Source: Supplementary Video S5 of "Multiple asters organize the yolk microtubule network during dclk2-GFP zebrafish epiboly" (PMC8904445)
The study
The authors use light-sheet and confocal microscopy to examine how microtubules are arranged around the large spherical yolk cell of zebrafish embryos during epiboly, the stage when cell layers thin and spread over the yolk.

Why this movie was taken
It is part of the basic description of the yolk network over time, giving a high-magnification view. The embryo is from the transgenic line Tg(XlEef1a1:dclk2a-GFP), with no drug treatment stated. Green is GFP fused to microtubule-binding doublecortin domains, so it labels microtubules. It is one panel, one channel, filmed live by confocal microscopy at the yolk surface, in the thin yolk cytoplasmic layer. Whether each frame is a single plane or a projection is not stated. The original has 616 time points, 8 s apart; this file has about 57 frames, so about 88 s apart if evenly spaced. The printed clock runs from 0 to 4928 s (about 82 min). Scale bar 10 µm.

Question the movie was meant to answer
Does the arrangement, density or brightness of microtubules in this small region of the yolk surface change over time, and if so, where and how?

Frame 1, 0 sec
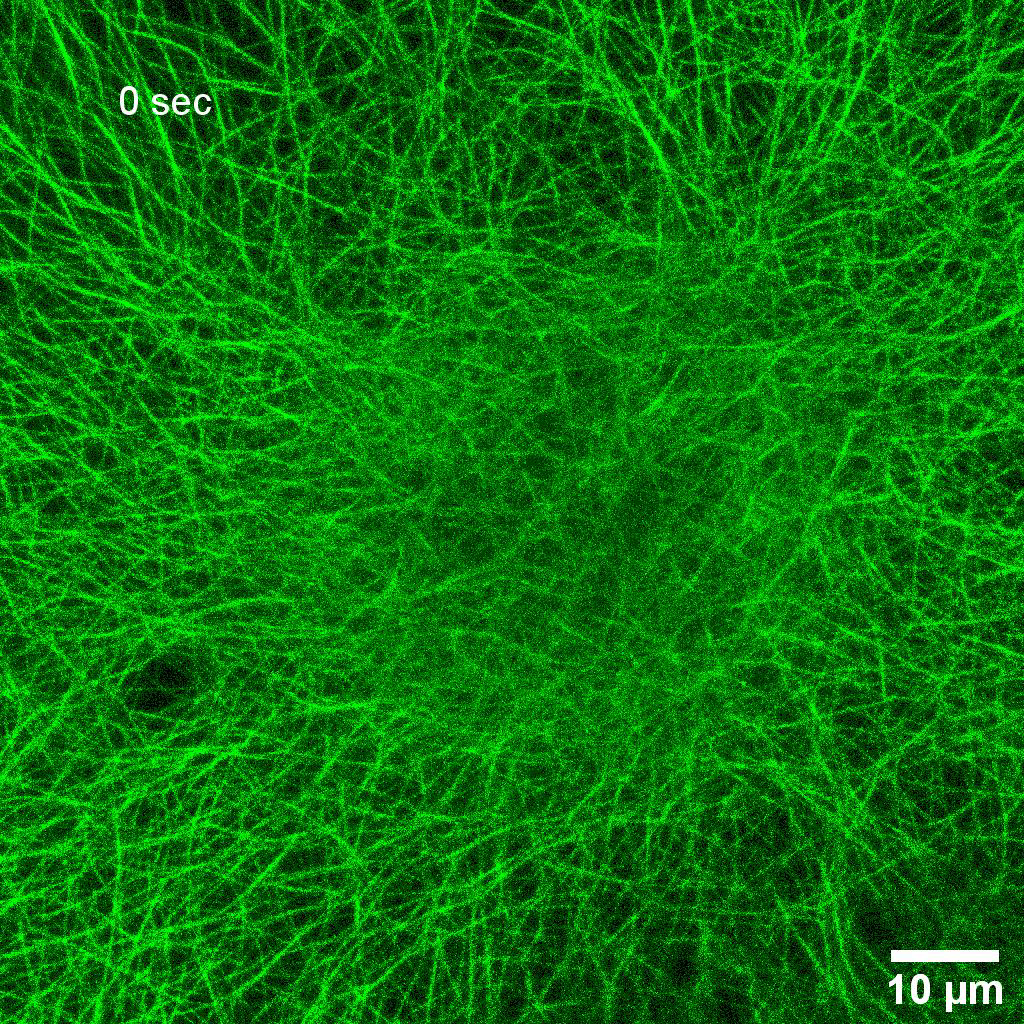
The zebrafish yolk is one giant cell, its yolk mass wrapped in a thin cytoplasmic layer that holds the microtubules seen here. From other work, the yolk cell contains an extensive network, including a longitudinal array along the animal-vegetal axis associated with the external yolk syncytial nuclei, and disrupting yolk microtubules moderately delays epiboly (PMC12912265). The doublecortin-domain GFP binds the microtubule lattice, so brightness reports polymer and bundling, with some unbound reporter probably adding haze. Doublecortin domains can themselves nucleate and stabilize microtubules (PMC7726794). The movie asks whether this patch, about 95 µm across, keeps its organization or remodels over 82 minutes.

At the start, the yolk cortex already holds a dense, interlaced network. Filaments cross at many angles, but the outer ones tend on average to point toward the middle of the field, so a loose radial array already exists. The radial trend vanishes in the middle, where the network is finer, about 12% dimmer and hazier, with few sharply resolved filaments. The array may be converging on a site there, or the layer may lie partly out of focus, so one frame cannot establish lower density. Microtubules also skirt a dark oval gap several micrometers wide, possibly a yolk granule or another inclusion that excludes them. No nucleus or compact organizing center can be identified, and growth and turnover cannot yet be judged.

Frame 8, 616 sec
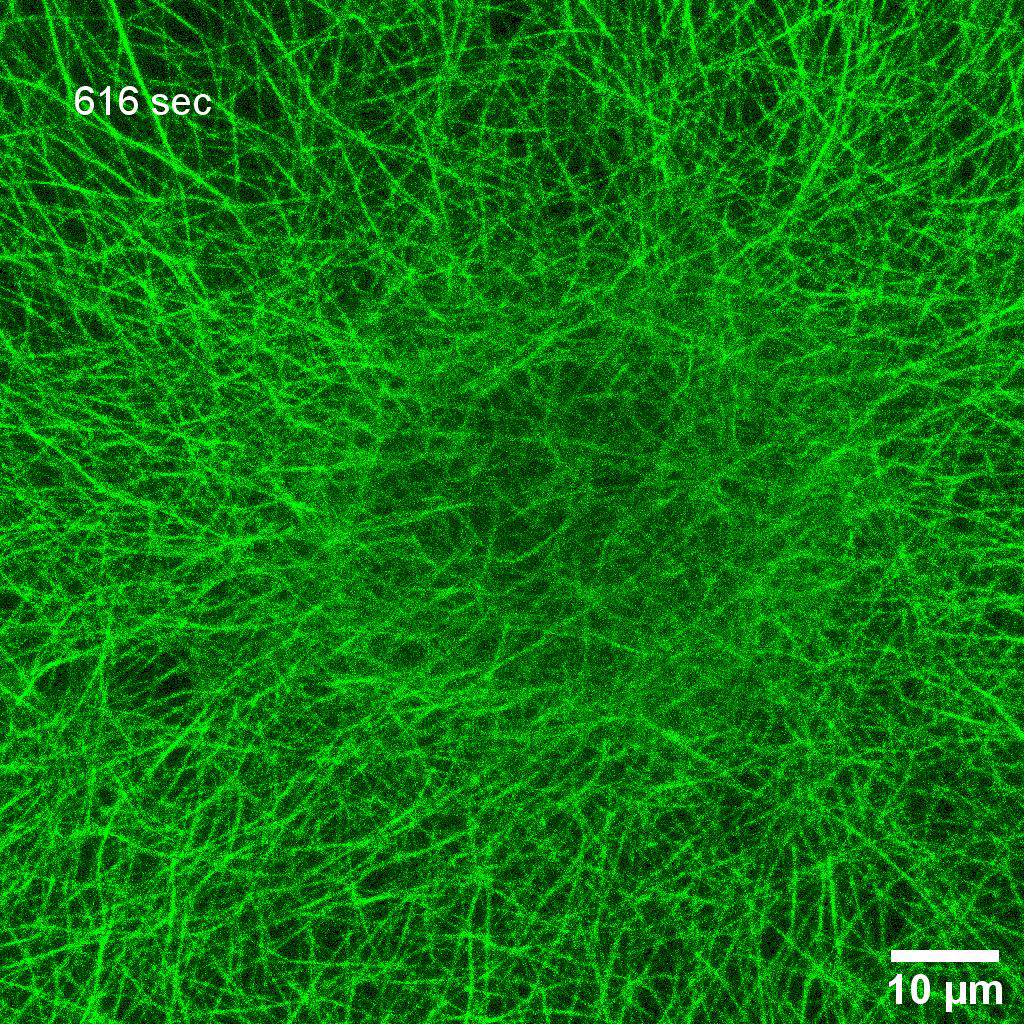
Over ten minutes the yolk cell keeps the broad layout of its cortical network while rearranging most of the filaments in it. Long, probably bundled microtubules still run through the outer regions with similar local alignment, but few can be matched one-to-one with the starting pattern. Growth and shrinkage of microtubules, sliding and cortical flow could all contribute, and samples 88 s apart are too sparse to separate them, since microtubules can grow many micrometers in that time.

The middle changes most: from about 350 s its haze thins, and separate, gently bowed filaments become readable against a darker background. The mesh may be opening there, or the cortex may have shifted relative to focus. The sparse corner near the scale bar fills with filaments, which has the same two explanations. The oval gap persists but is now crossed by fine microtubules, so whatever lies there does not fully exclude them, at least above or below it.

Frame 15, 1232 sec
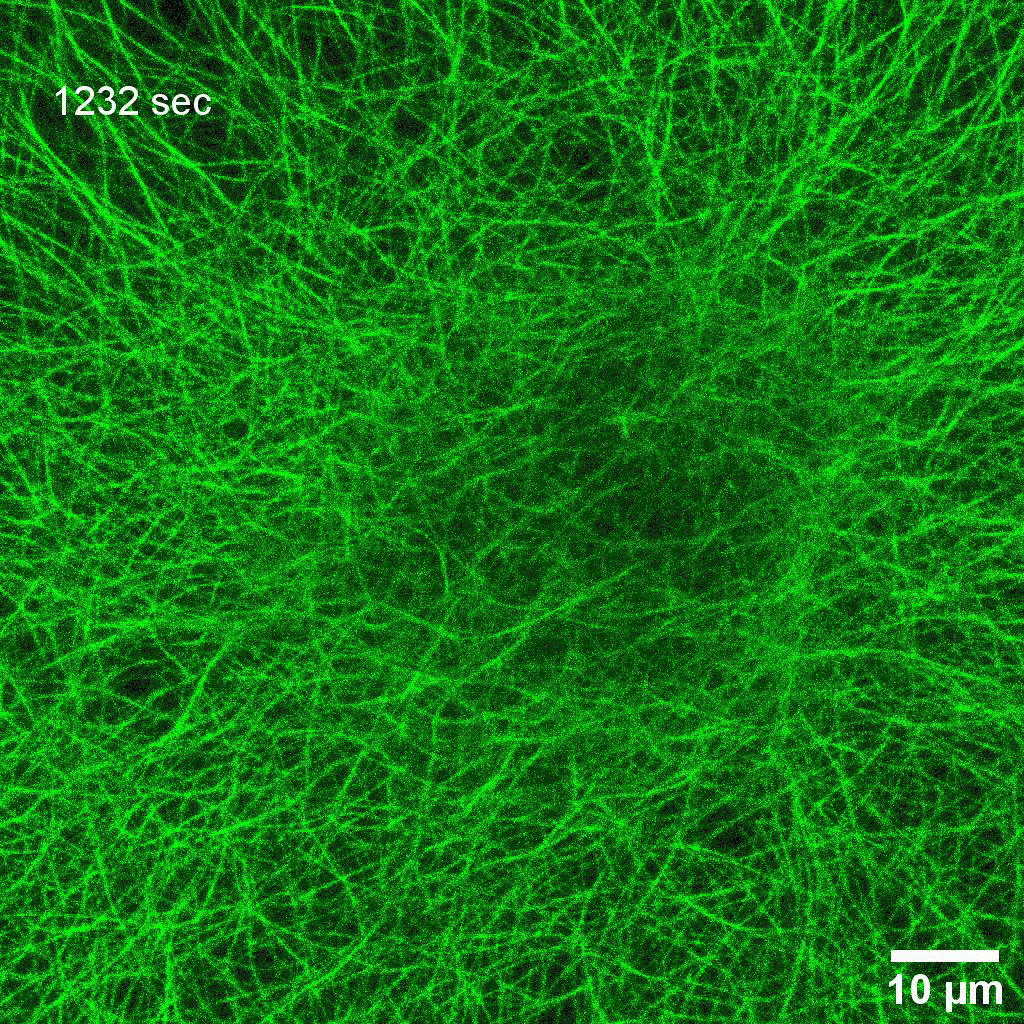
The yolk cell is opening a dim patch in the middle of its cortical network, and microtubules there are replaced faster than those around them. The middle falls from about 80% to about 70% of the surround's brightness, mostly by 1144 s, and the clearly dim area grows from a small spot to about 23 µm across. Bowed filaments and probable bundles appear, cross and vanish inside it, and almost none can be followed from one sample to the next. In the surround many filaments are still recognizable after 88 s and some after 176 s. The oval gap stays within a few micrometers of its earlier position and the surrounding network does not drift, so bulk flow is unlikely to explain the reshuffling. Dynamic instability, sliding and movement in or out of focus could each contribute.

The darkest part ends several micrometers nearer the side away from the gap. Its persistence makes momentary flicker an unlikely cause. Mainly the diffuse signal between filaments is lost, while resolved filaments keep their contrast, so a dense unresolved layer may be thinning or moving away in depth beneath them. The outer network remains dense and still leans toward the middle, with long, aligned filaments prominent at the upper corners, so no general loss of polymer is evident.

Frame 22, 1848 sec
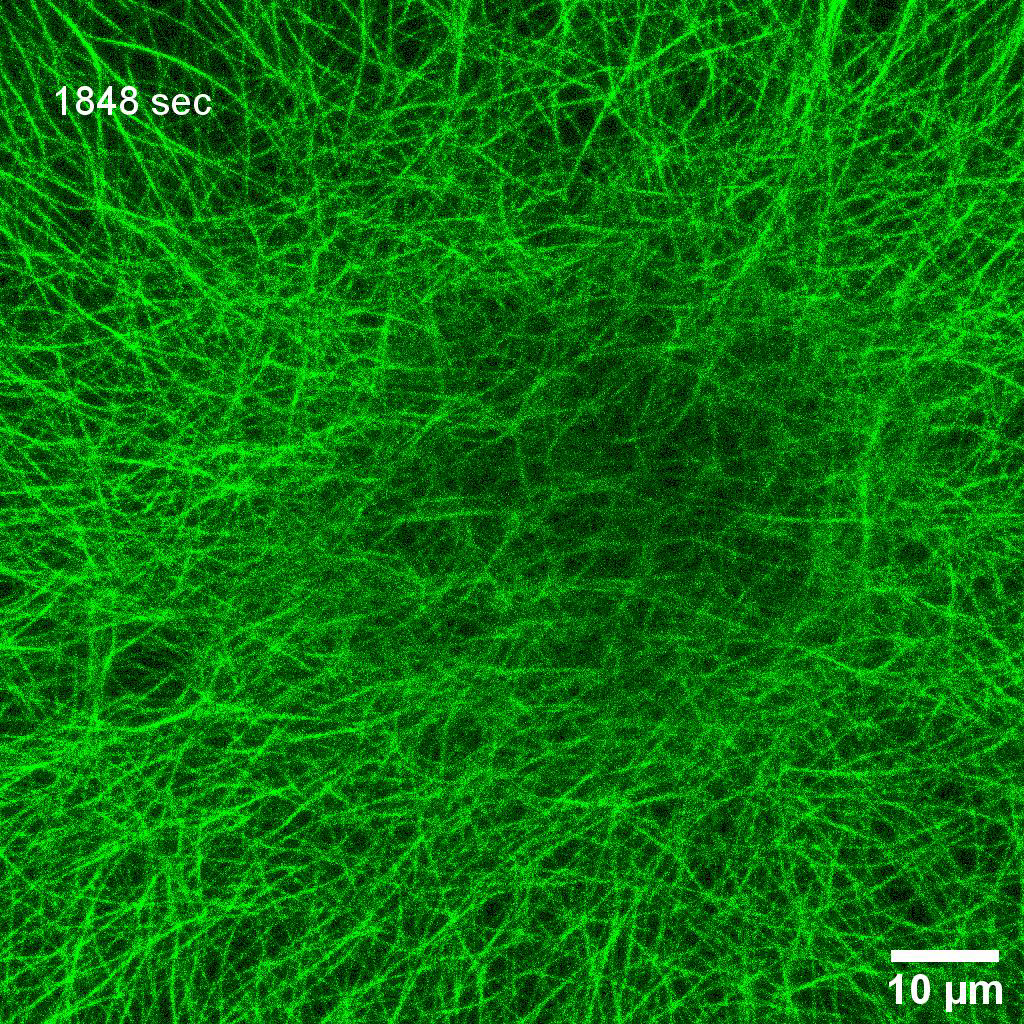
The yolk cell is widening the sparse central region of its cortical network, from about 23 to 32 µm across its dimmest part, while the dense surround persists. The patch spreads without getting much darker. Its border away from the oval gap moves about 5 µm outward, mostly between about 1320 and 1584 s, then nearly stalls, and the border facing the clock also moves outward. The gap stays in place, so the whole cortex is not simply sliding sideways. From about 1500 s, microtubules curve along the border away from the gap, with a bright, probably bundled strand by the end. They may be bending around a change in the shape of the cortex there.

Inside the patch, filaments keep exchanging between samples, but many are faint yet sharp, so simple defocus does not explain the dimming. Either polymer is locally thinning, or a dense layer is moving away from the optical plane while a sparser one stays in view. In one companion cross-section of the same reporter line, the cortex sinks toward the yolk as a microtubule aster forms, so a pit is a better guess here than a bulge.

Near the upper right, a thick bundle is prominent from about 1584 s and lasts through the end. Microtubules may be gathering or sliding together there.

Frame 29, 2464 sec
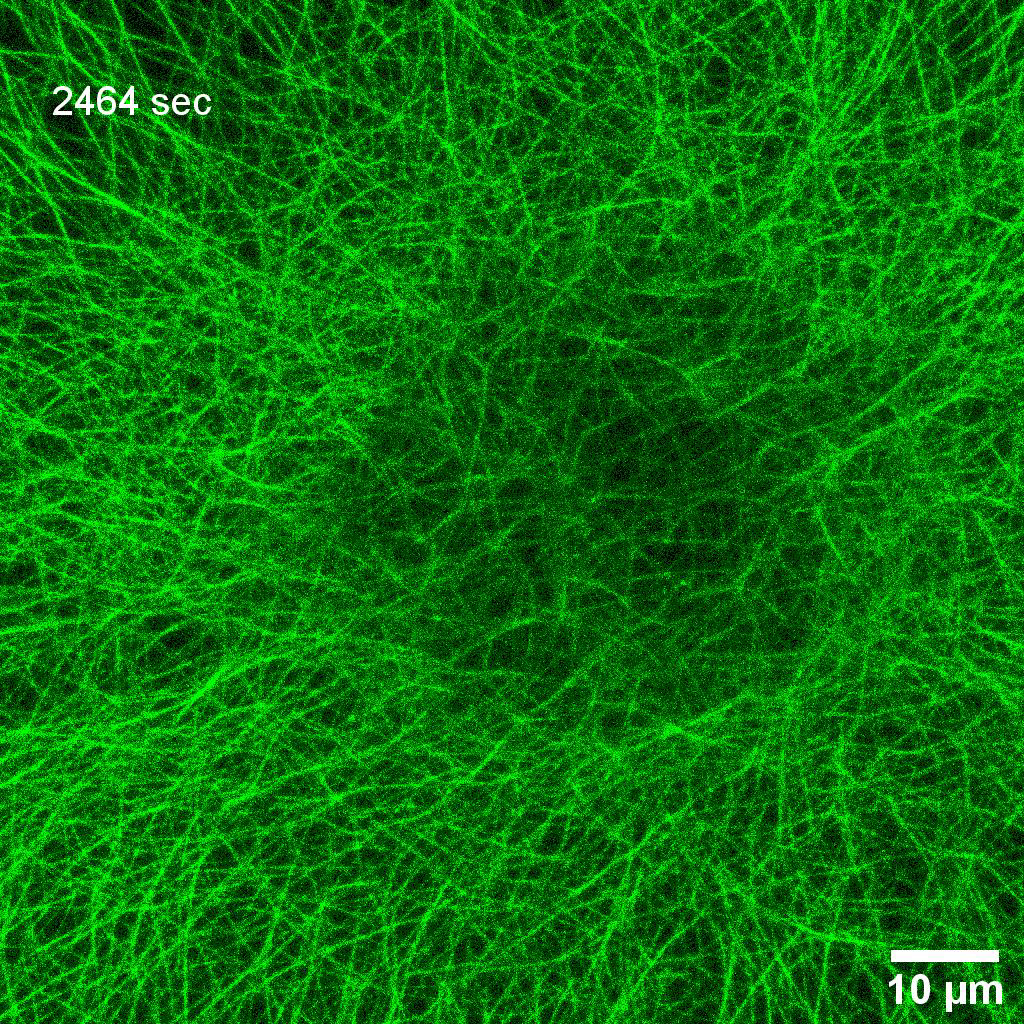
The yolk cell keeps the sparse central region of its network and makes it rounder and better bounded, from about 32 to 38 µm across, while replacing nearly all the filaments inside. The border away from the oval gap barely moves, whereas the border nearer the gap retreats by several micrometers, mostly by about 2024 s. Long microtubules now sweep around the lower rim on the gap side, as they might around the lip of a shallow pit. Diffuse signal in the patch keeps falling while resolved filaments there stay as contrasted as before, which fits a dense layer sinking out of view under a sparser one. Local loss of unresolved polymer could look similar, so true thinning remains unproven.

Microtubules also organize briefly within the patch: from about 2288 s, several converge at its far border, and an oblique bundle there remains at the end. Crossing, zippering or sliding could explain this. The convergence is at the edge, not at the middle where the outer array points, so it does not mark an organizing center for the whole array.

The bright strand that lined that border at 1848 s is lost within about three minutes, so any bending along it was brief. The thick upper-right bundle has also thinned or splayed by the end, so neither is a fixed feature.

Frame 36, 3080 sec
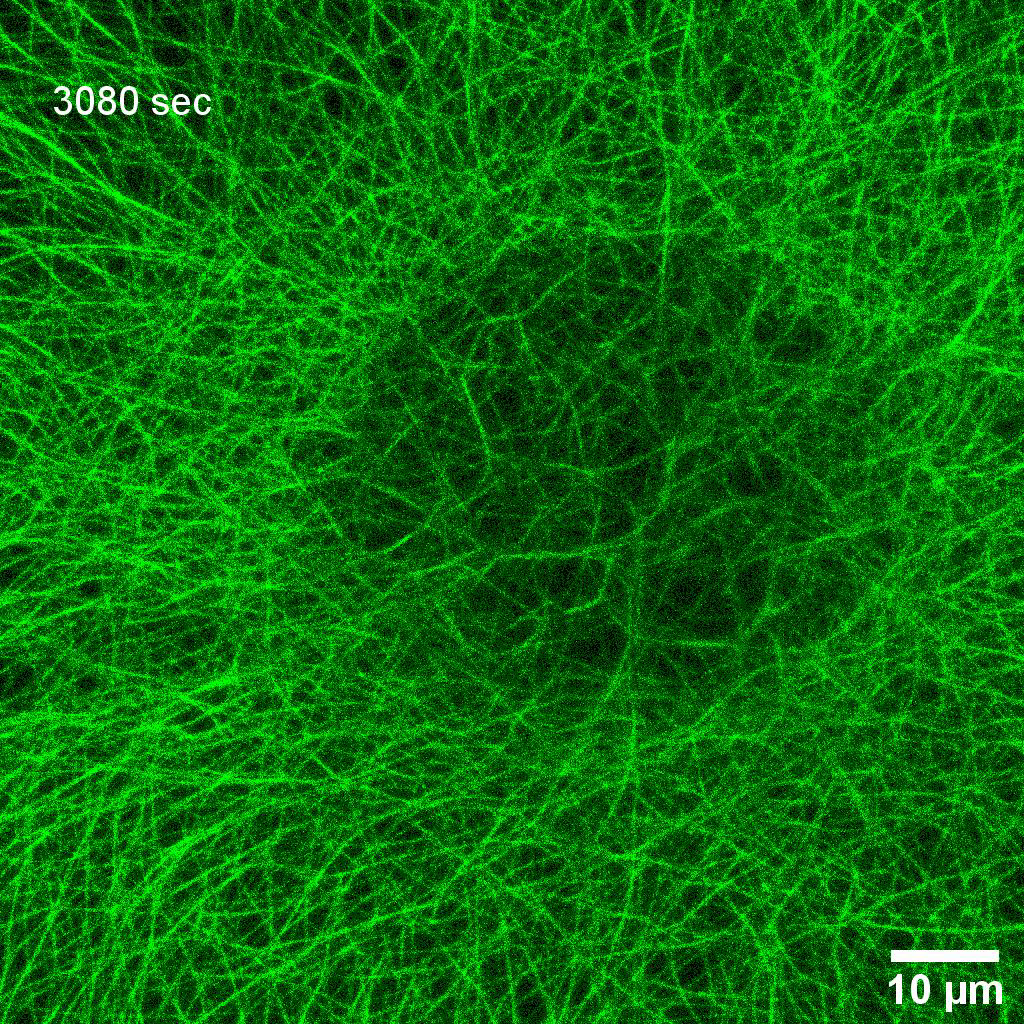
The yolk cell's sparse central region is shifting from a hazy, fine mesh to a coarser network with open pores, and by the end it is a more clearly bounded patch nearly 50 µm along its longer axis and about 42 µm along the shorter. The change is clearest from about 2816 s, when separate strands meet at angles around darker spaces. Microtubules may be zippering or being crosslinked into bundles. The loss of haze alone could also expose strands already there, since their contrast hardly changes. The surround stays dense and sharply resolved, so global defocus is unlikely.

Within the patch, a strand on the side nearer the clock recurs at nearly the same place from about 2816 to 3080 s while the filaments meeting it change. If it is one bundle, some assemblies outlast the rapid exchange around them. Its kinks suggest local attachment or pulling, though crossings could look alike.

The oval gap first broadens. By 2816 to 2904 s it is a lens roughly 15 µm long, bridged by sparse, fine microtubules and bordered by brighter ones, and by 3080 s it is largely filled. The surrounding network can therefore open and close over a small site within minutes, by movement in depth or by new microtubules crossing it.

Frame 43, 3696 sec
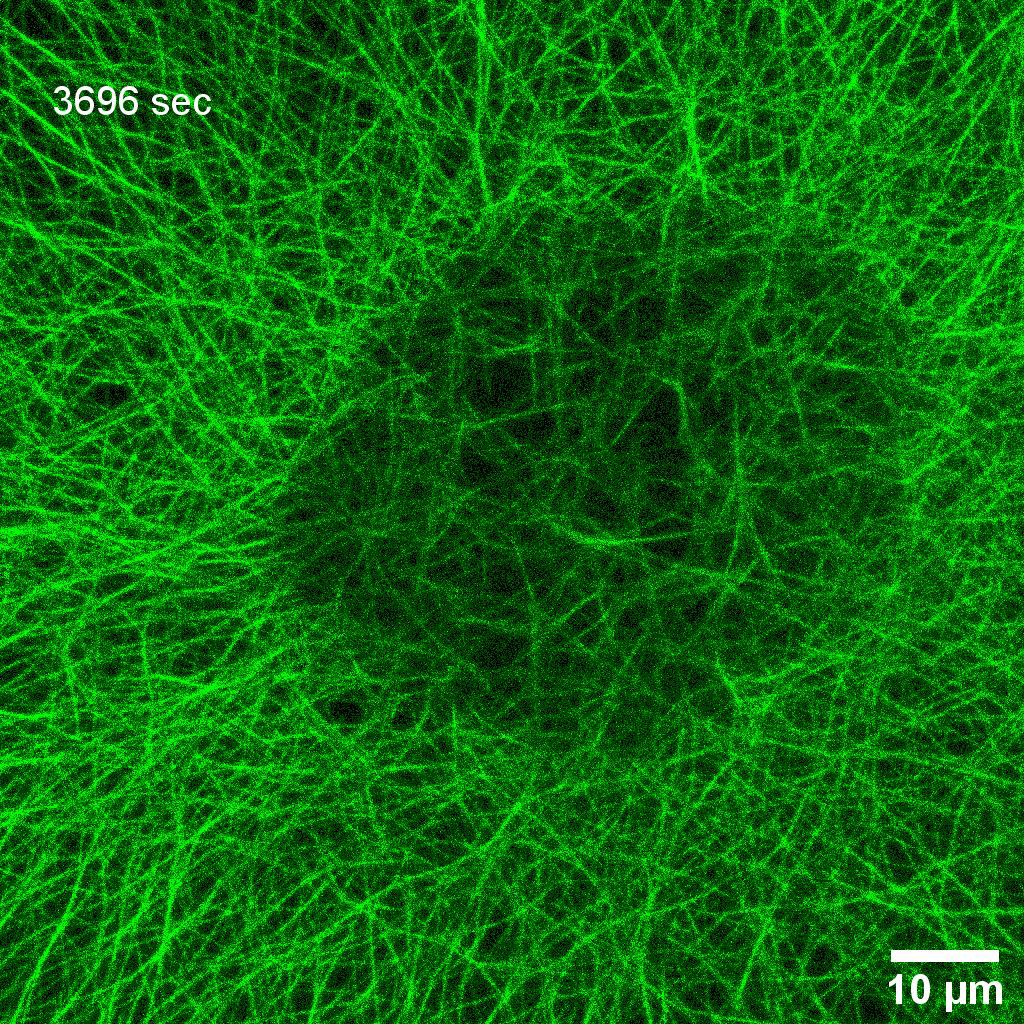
The yolk cell is enlarging the sparse patch in its cortical network, from about 50 to 56 µm across its longer axis and 42 to 48 µm across the shorter, and its boundary is now abrupt. Expansion is uneven: the border facing the clock gains only about 2 µm and then stalls, while the border between the clock and the old oval gap advances nearly steadily at about 0.3 µm per minute, and the lower rim retreats mainly before about 3430 s. Local change therefore fits better than one uniform spread. On the clock side, dense microtubules run toward the patch and fade sharply at its edge. They may really end or depolymerize there, or dip toward the yolk and out of the optical plane. Sharp filaments inside rule out simple blur, but not a sparser layer at another depth.

Microtubules inside keep turning over. The strand that recurred until 3080 s is gone by about 3256 s, but a bowed bundle recurs in the middle from 3520 to 3696 s, perhaps stabilized by crosslinking. Outside, a bundle ending near the upper rim gathers by about 3432 s and persists to the end, so the dense surround still assembles bundles and general polymer loss remains unlikely.

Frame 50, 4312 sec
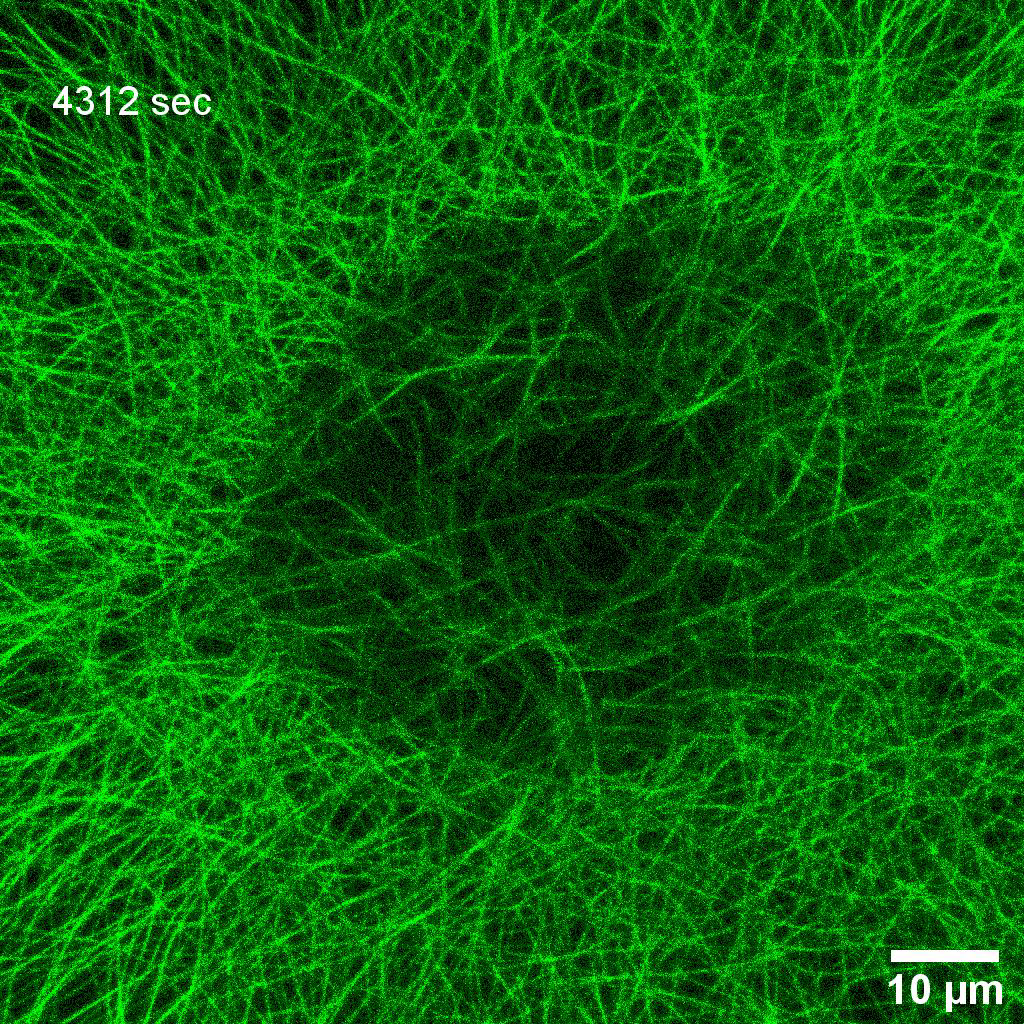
The yolk cell now dims its sparse patch faster than at any other stage so far: the middle falls from about 57% to 39% of the surround's brightness. The loss is mainly of the diffuse signal between filaments, since resolved strands keep their contrast, as expected if a dense layer sinks away beneath a sparser one or if unresolved polymer disappears. The patch also widens, from about 56 to 62 µm across. The upper rim barely moves, while the border on the clock and gap side advances at about 0.3 µm per minute without a clear stall. The surround loses very little brightness, so bleaching cannot account for the central change.

Inside, the bowed bundle gives way by 3784 s to filaments radiating from nearly the same spot. They may be splaying from a crosslinked site, but the focus fades and is gone by 4048 s, so a stable organizing center is unlikely. A new oblique bundle recurs near the clock-side upper border from about 4224 to 4312 s as its neighbours change.

The bundle ending at the upper rim recurs in nearly the same place, though fainter by the end. It outlasts anything inside the patch by many minutes, so local anchoring is possible and the surround is the more stable network.

